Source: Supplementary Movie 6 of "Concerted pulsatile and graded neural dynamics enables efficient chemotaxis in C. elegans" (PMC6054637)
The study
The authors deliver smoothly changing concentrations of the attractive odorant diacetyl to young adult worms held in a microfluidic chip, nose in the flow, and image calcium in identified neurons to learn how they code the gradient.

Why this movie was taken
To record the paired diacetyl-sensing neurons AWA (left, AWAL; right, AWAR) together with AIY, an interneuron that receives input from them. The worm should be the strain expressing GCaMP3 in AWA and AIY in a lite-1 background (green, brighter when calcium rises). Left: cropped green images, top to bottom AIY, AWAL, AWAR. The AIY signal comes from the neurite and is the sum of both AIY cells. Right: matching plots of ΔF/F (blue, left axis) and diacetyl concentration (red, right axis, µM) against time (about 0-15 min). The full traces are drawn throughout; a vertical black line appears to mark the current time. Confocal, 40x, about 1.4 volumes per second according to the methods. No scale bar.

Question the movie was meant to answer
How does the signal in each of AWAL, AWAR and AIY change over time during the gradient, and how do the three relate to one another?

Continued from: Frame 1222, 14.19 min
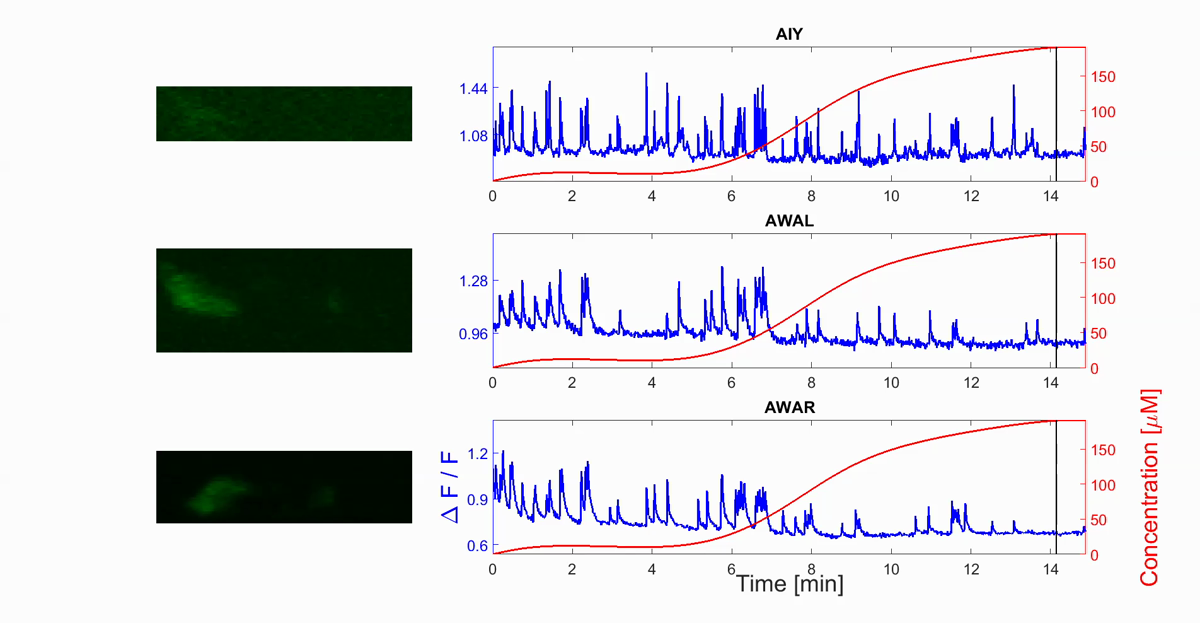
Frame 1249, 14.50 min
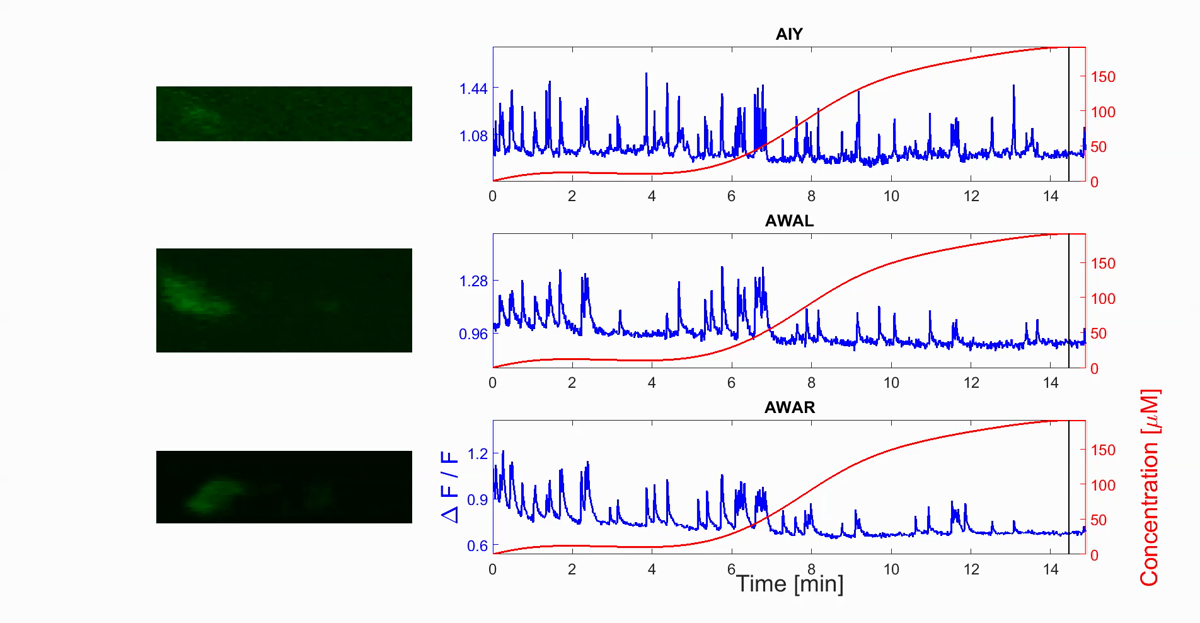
The AWA pair stays silent as diacetyl holds flat near 190 µM. AWAL has not fired for about 45-50 s and AWAR for over 80 s, and both traces and cell bodies remain at baseline apart from small flicker. Each cell has paused this long before, but usually its partner fired in the meantime. This is now slightly longer than the pair's earlier joint pauses of about 40 s, near 3.5 and 12.2 min. That modestly strengthens the case that steady odour does not sustain AWA firing, probably because the cells have adapted. With firing already so sparse, though, chance is still plausible.

AIY also gives no transient, so its other inputs and its own dynamics are not exciting it visibly without AWA. The rises without an AWA pulse near 4.2 and 13.55 min each began within seconds of an AWA pulse. They could therefore reflect release driven by lingering AWA calcium, or an AIY state that brief AWA firing helps to set up.

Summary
AWA neurons detect diacetyl and, in this worm, answer its smooth change with discrete calcium pulses rather than a graded copy. AWAR and AIY were already active as the recording opened. Both AWA cells then pulsed about every 15-20 s during the first gentle rise (0.2-1.7 min) and fired a late cluster near 2.3 min, after the odour had peaked. Firing became sparse while the odour slowly fell (2.5-3.7 min). AWAR resumed alone near 3.9 min, and the two cells then took turns or fired together as diacetyl climbed again. Dense shared bursts came at 6.1-6.85 min, while the fractional rise was near its fastest. Firing then thinned from 7 to 13.8 min, with smaller pulses and a brief burst near 11.6 min, although absolute slope peaked near 7.8 min. All three signals were silent at the 190 µM plateau up to 14.5 min; the traces show one last small event near 14.85 min. AIY gave faster transients with most AWA pulses, whichever cell fired. Adaptation probably explains the declining response; repeated diacetyl is known to adapt AWA by removing receptor from its cilia (PMC11593760).

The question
The movie answers how the signals change and relate clearly for this worm, but what they encode only partly. Of about 36 firing events, half are shared, 11 are AWAR alone and 7 AWAL alone. Shared events dominate early (7 of 8 before 2.5 min) and are a minority after 7 min (5 of 16). Even shared events can be offset by 2-4 s, with either cell leading. AIY transients accompany nearly all pulses from either cell and decay sooner, with amplitudes that do not follow AWA's; AIY also rises without a new AWA pulse near 4.2 and 13.55 min. Pulsing follows neither concentration (frequent early, absent at 14.5 min) nor absolute slope (bursts at 6.1-6.85 min, weak near 8 min). Relative rise fits the bursts but not large pulses at about 11% per minute near 1.7 min, the 2.3 min cluster with no rise, or the 11.6 min burst at about 6%. Recent history must matter. Receptor saturation is unlikely: other worms in the study pulse near full size at about 190 and 470 µM. One worm and one gradient cannot isolate adaptation or prove that AWA drives AIY.

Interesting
AIY's gain varies: AWAR alone evokes AIY's largest transient near 3.9 min, less than half that 12 s later, and little near 10.6 or 11.85 min; then a small AWAR pulse at 13.1 min evokes a tall one. AIY's state or other inputs may gate transmission. There is a precedent: AIA answers AWA reliably only when other sensory neurons release it from inhibition (PMC6894930). The mismatch is clear; its cause is not. Test by activating AWA optogenetically while blocking other inputs and imaging each AIY.

AWAL and AWAR begin mostly together and end mostly apart. Strong drive is not the only route to joint firing, since they also fire together at 2.3, 10.95 and 11.6 min. Two partly independent sensors could fill each other's gaps. I am fairly sure of the independence, less of its use. Test by ablating one AWA and measuring AIY's responses and chemotaxis, across many worms.

After the bursts ending near 6.85 min, AWA pulses shrink and AWAL's baseline stays lower. AIY's baseline also sits low, but it had dipped near 5 min and recovers by about 12 min, and AWAR's rises slightly after 8.5 min, so bleaching alone does not fit. Calcium-dependent adaptation or channel inactivation could shrink the pulses; focus drift could contribute. I am unsure. Test by repeating the same fractional rise at different backgrounds, with a calcium-insensitive reference fluorophore and voltage recording.

